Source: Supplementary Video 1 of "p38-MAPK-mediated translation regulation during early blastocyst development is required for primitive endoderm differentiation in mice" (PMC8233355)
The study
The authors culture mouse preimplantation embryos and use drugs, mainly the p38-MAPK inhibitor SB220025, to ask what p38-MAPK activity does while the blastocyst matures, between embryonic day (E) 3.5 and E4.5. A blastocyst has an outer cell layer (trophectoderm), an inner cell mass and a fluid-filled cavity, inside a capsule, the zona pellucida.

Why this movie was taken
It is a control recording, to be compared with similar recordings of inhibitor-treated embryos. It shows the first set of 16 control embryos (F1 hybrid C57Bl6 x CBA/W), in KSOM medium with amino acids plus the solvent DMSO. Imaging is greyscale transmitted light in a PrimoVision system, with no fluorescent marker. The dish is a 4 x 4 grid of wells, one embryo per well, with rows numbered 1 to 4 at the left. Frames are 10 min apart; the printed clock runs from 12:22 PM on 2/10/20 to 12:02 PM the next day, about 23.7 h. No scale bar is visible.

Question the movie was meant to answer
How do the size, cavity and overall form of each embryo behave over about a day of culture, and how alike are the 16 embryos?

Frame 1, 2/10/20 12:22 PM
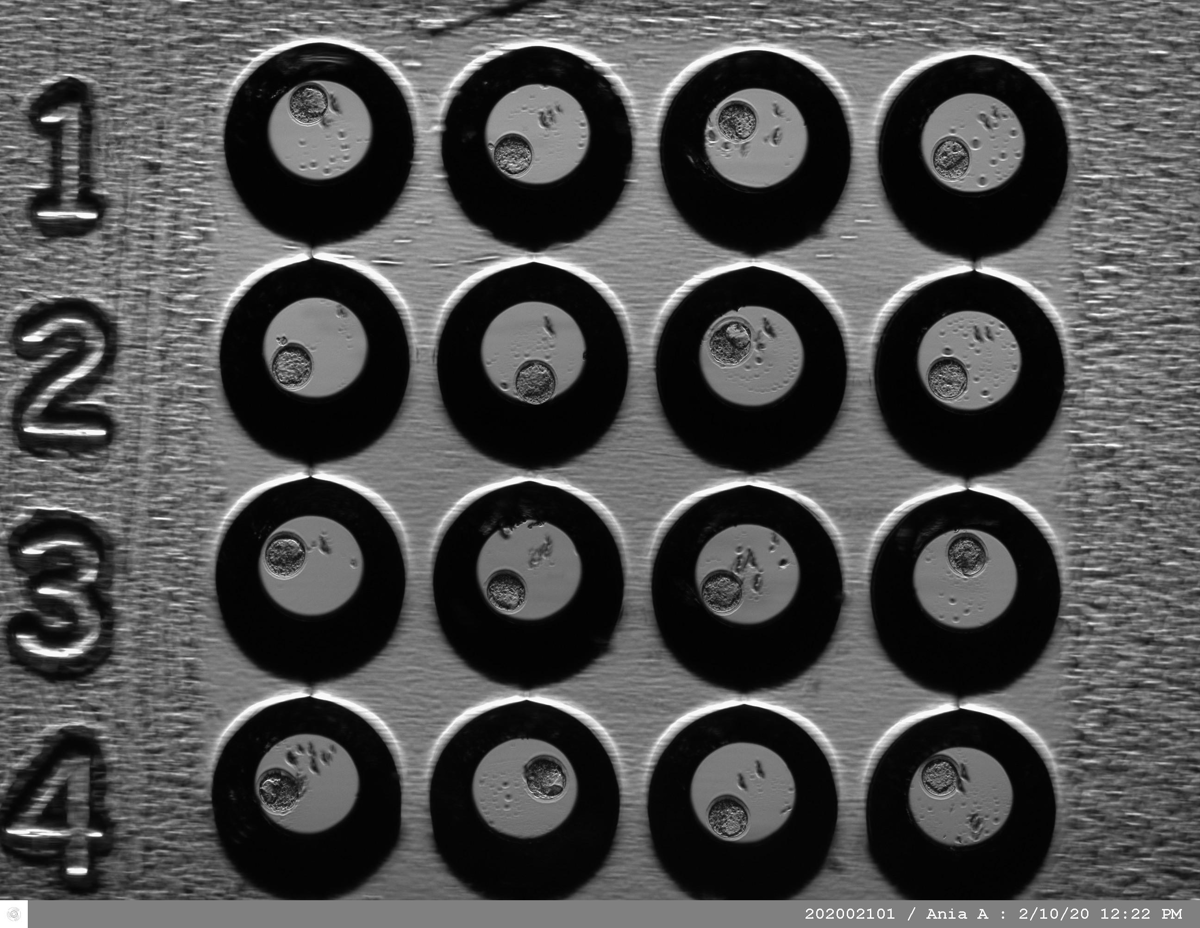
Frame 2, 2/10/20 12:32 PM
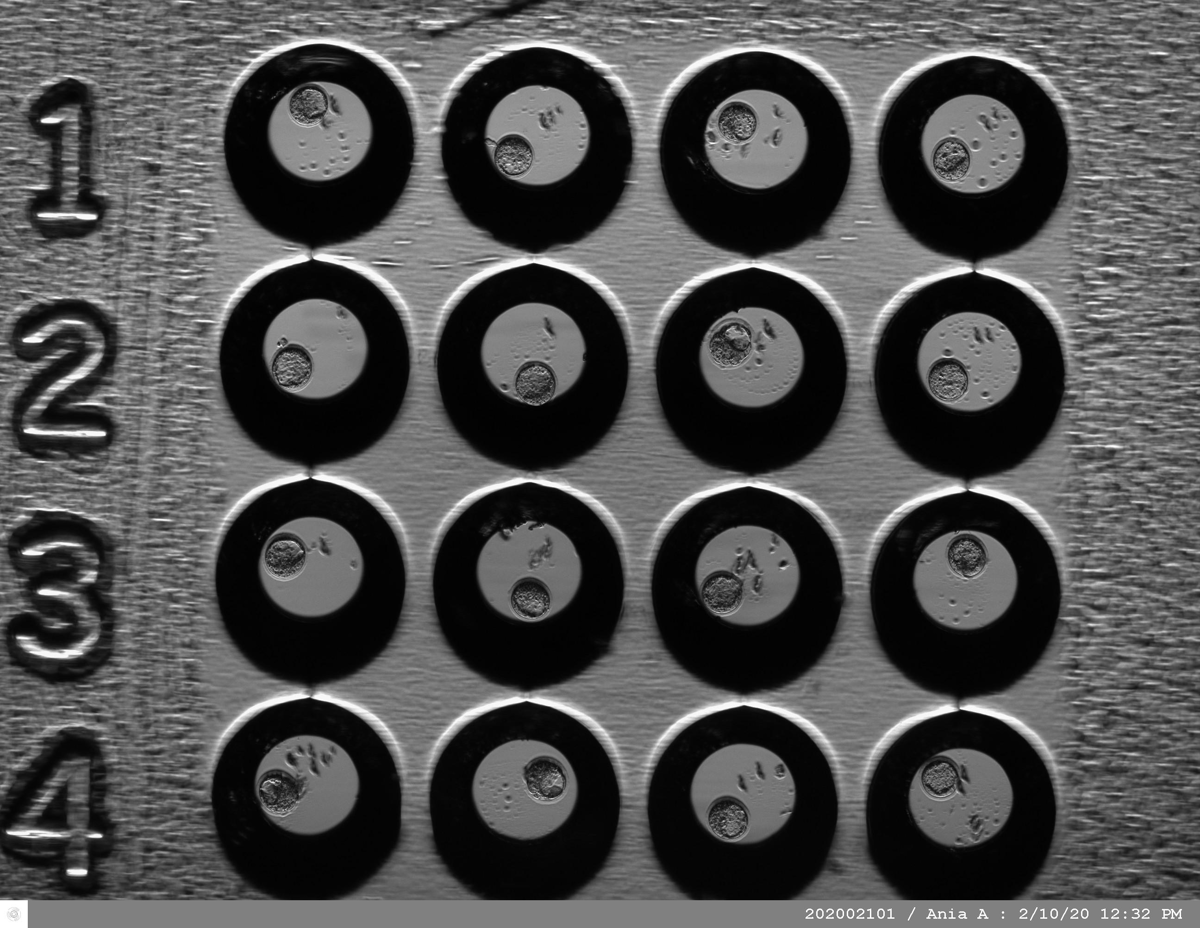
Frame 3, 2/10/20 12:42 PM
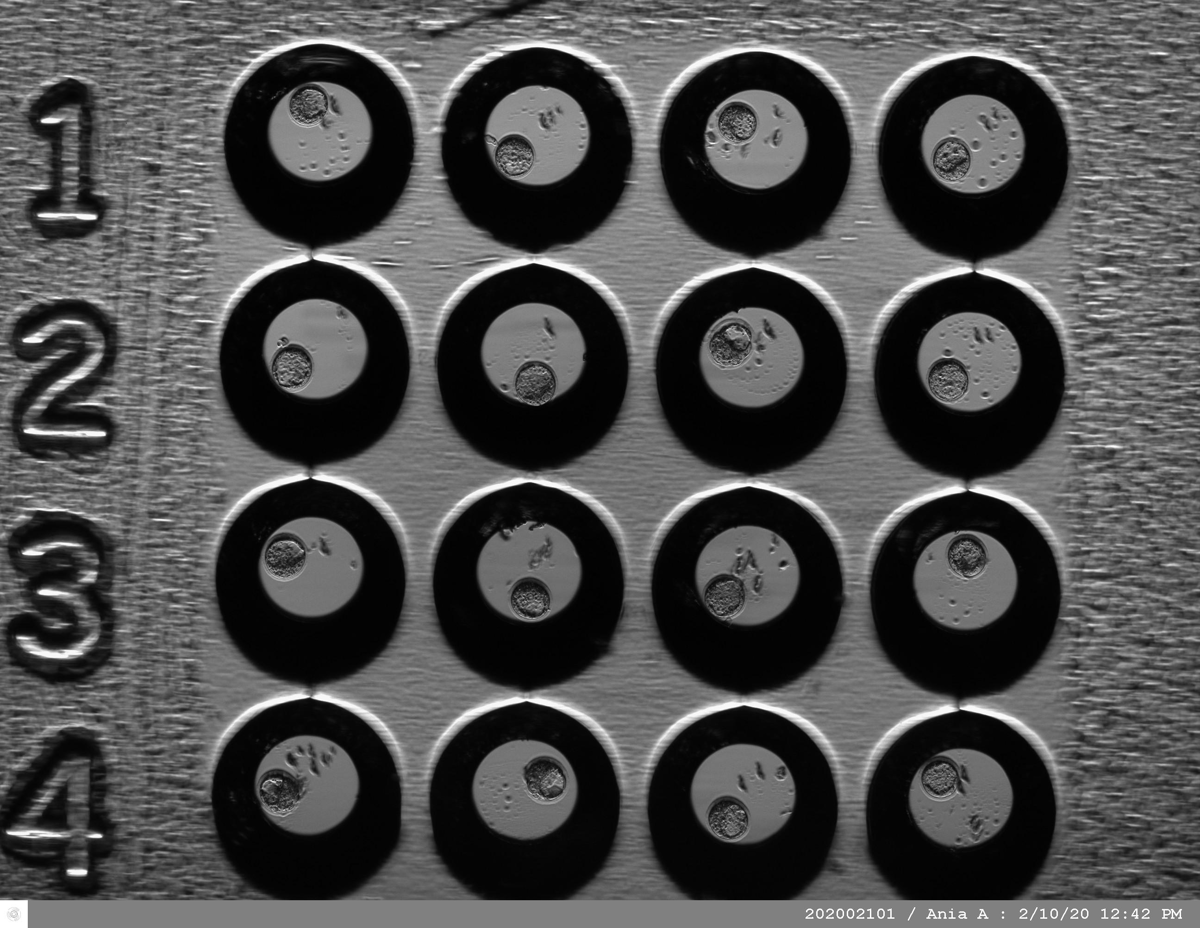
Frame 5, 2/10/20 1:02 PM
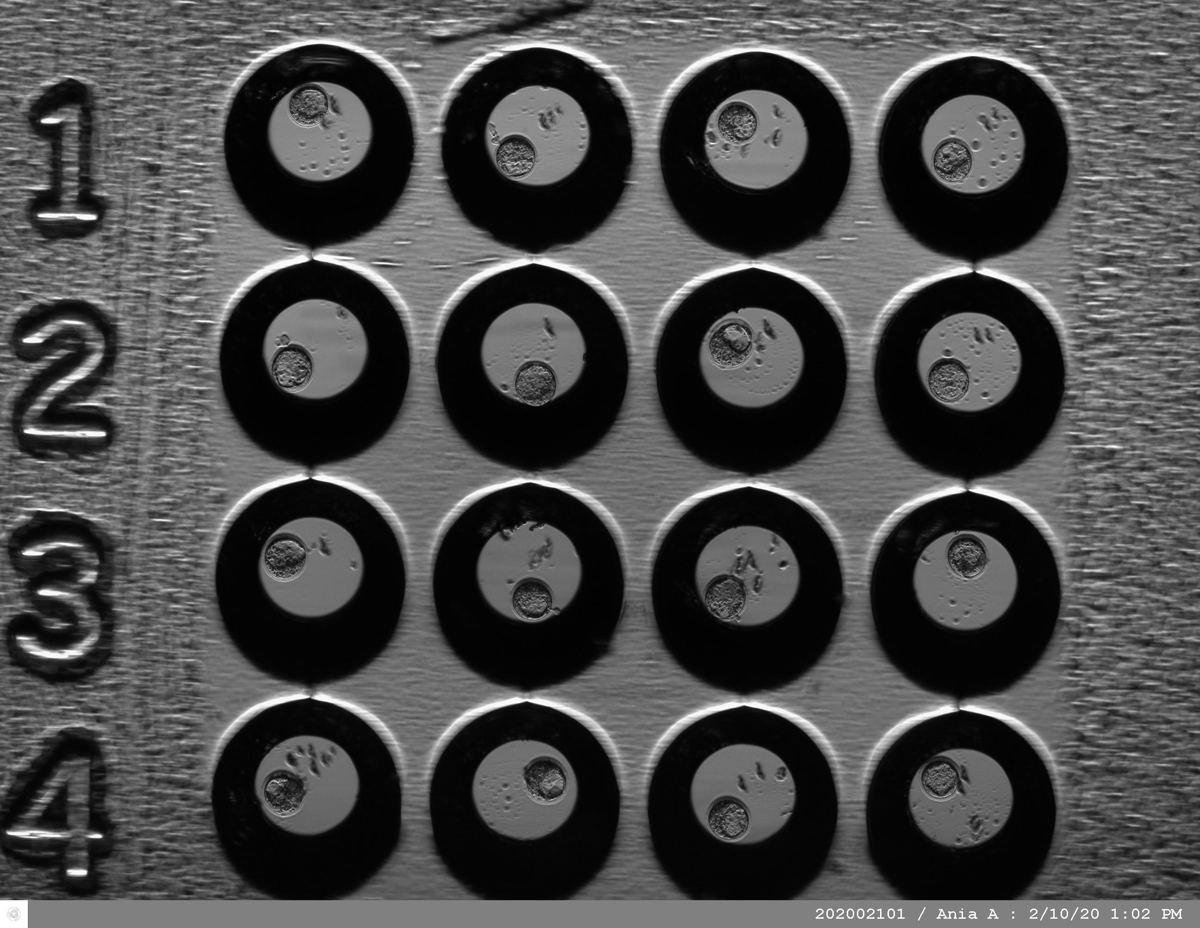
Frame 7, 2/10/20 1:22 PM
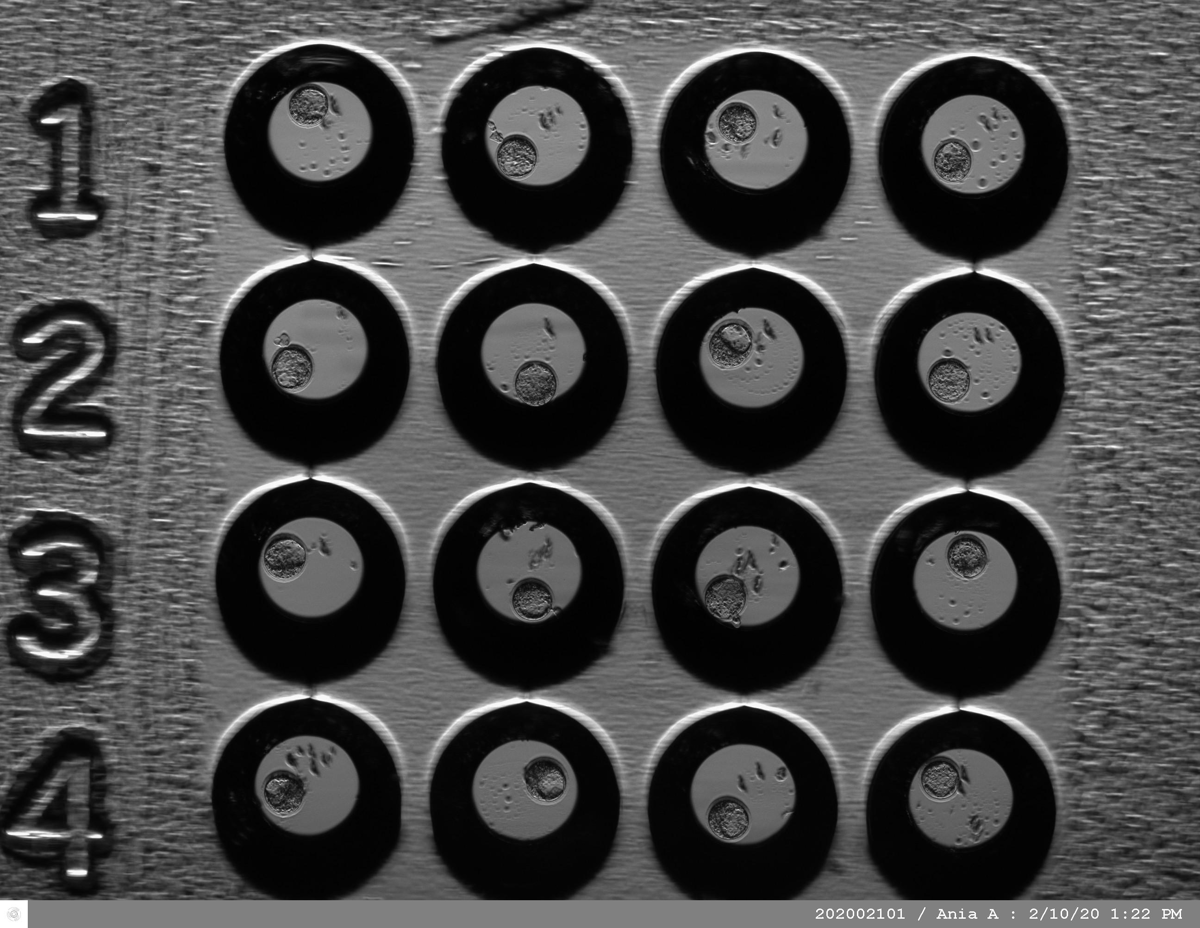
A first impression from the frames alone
Living-looking processes leave the zona before the embryo has expanded. The frames show a bead beside the second embryo of row 1 lengthen within ten minutes, reach the well wall by frame 5 and draw back into a lobed cluster by frame 9. Buds beside four others appear or swell by frame 11, while embryo outlines hardly change. Hatching is usually described as following cavity expansion and zona thinning. Established work says fertilised mouse zonae keep a sperm-made gap. My inference is that trophectoderm cells or blebs exit through existing gaps with little cavity pressure, so first exit and expansion could be separate processes. Extruded cells, or polar-body or dying-cell fragments, remain possible.

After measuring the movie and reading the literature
Mouse embryos poke through their capsule early
In 11 of 32 control mouse blastocysts (some faint), small buds appeared outside the capsule within about two and a half hours of the start of filming; in the one embryo filmed large enough to measure, this came before most of its swelling, much as published work describes slow hatching through a small hole.

What cannot be decided comes first: these are small, unlabelled images, so the buds' identity, their continuity with the trophectoderm, the hole itself and cavity pressure are all untested.

The observation holds. All five embryos named by the reader (5 of 16) carry a bud by frame 14. In the second embryo of row 1 a bead is outside at frame 1, becomes a process touching the well wall within 10-20 minutes, then a beaded strand, and by frames 9-14 a shorter lobed cluster. Two of the five already have a bud at frame 1, so their onset is unseen. The authors' magnified control, Video 3, is the fourth embryo of row 1: a dot appears outside a thick zona at frame 7 and is an oval bud by frame 12. Its outer size was only 1-4% above the start at exit and 25% above by frame 26. That is the only embryo in which exit before most expansion was measured.

By-eye counts by frame 15 give 6 of 16 in the second control field, three of them faint, and 3 and about 4 of 16 in the inhibitor fields. The single magnified treated embryo never buds. Early budding is thus common and not abolished by p38 inhibition.

I favour slow hatching through a small opening. All eight early-budding controls followed at higher zoom later carry larger outgrowths. Several results count against a simple version. Only two or three of seven treated early buds look multicellular by frame 100, one treated embryo has about three buds at separate points, and one control bud nearly vanishes before a later outgrowth. In Video 3 the first bud becomes a clear sphere and the lasting outgrowth forms beside it. Some buds may therefore be blebs or dying cells. Low pressure is not shown: the magnified embryo filled its zona, had a cavity and was growing before exit. But another embryo shows a gap inside the zona at exit.

The source paper's Fig. 1e reports end-point hatching and area, with hatching labelled for hours 15-22, not onset. The nearest paper, PMC5911372, already reports hatching of fertilised mouse embryos from 72 h over about 42 h, a leaking breach, and trophoblast cells leaving by a drilled hole while expansion continued; it also concludes that the breach is not the main cause of the early start. What remains new is the extension and shortening of processes in three of 64 embryos. The finding is real, but its main point is already known.

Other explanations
1. Active projections crossing the zona with little pressure, about 10%. For: r1c2 lengthens to the wall and shortens; thin processes that are rounded at the next sampled frame also appear in Video 4 w0 (f15 to f30) and Video 5 w5 (f8 to f15): 3 of 64 embryos. For: r3c2 shows a gap inside the zona at exit. Against: no membrane marker; squeezed blebs also round up.
2. Extruded or dying cells, polar-body or cytoplasmic fragments, about 17% as the general explanation and probably right for some buds. For: r1c4's first bud is a clear, nearly empty sphere by f75-f95 and the lasting outgrowth forms beside it; several treated buds stay as clear spheres. Against: 8 of 8 followed control early budders later carry larger outgrowths, although an outgrowth at the same opening does not prove that the first bud was living trophectoderm.
3. Debris or focus artefact, about 3% overall; higher for faint Video 2 and Video 5 cases. Against for the five main embryos: buds grow and stay attached while debris is fixed.
4. Opening caused by handling or zona digestion by the embryo rather than sperm: compatible with the best explanation and not separable here. Embryos were cultured from the 2-cell stage (Fig. 1e).
5. Solvent effect: untestable, no solvent-free movie.

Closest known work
Nearest: PMC5911372 (opened; Zhan et al. 2018). SAME: mouse F1 fertilised embryos in KSOM with amino acids start hatching at 72 h, when the paper places early blastocysts, and take about 42 h; 48 h fertilised embryos leak cytoplasm through a zona breach in hypotonic shock and parthenogenetic ones do not; with a drilled 5 um hole some trophoblast cells come out while the blastocyst keeps expanding and breaks out elsewhere, so first exit and final breakout are already separated. It already makes the parthenogenetic comparison that the reader proposes. DIFFERS: the authors conclude that the breach is not the main cause of the different hatching dynamics, and no 10-min extension and shortening is described in the parts read.
Others: PMC5383253 (passages opened): figure-8 hatching in PrimoVision time-lapse, small holes linked to it; later stage. PMC8564066 (passages opened): a 10 um hole drilled at the 2-cell stage raises hatching at 96 h from 8.5% to 65%; artificial hole. PMC3606362, PMC7015891: abstracts only.
Left as new: only the fine-grained extension and shortening of processes (3 of 64 embryos, one followed frame by frame). Trophectoderm projections in other mammals are recalled, not found in these searches.

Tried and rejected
Automatic outline areas for all four large fields gave no output. A lighter version on the main movie failed in several wells near debris or the wall and was not used, so there is no cohort test of exit against size. An attempt to isolate the inner embryo boundary in Video 3 still followed the outer zona edge. Debris or focus artefact rejected for the five main embryos. Specificity to controls rejected. Searches for early exit without expansion, projections or blebbing found nothing closer than PMC5911372.

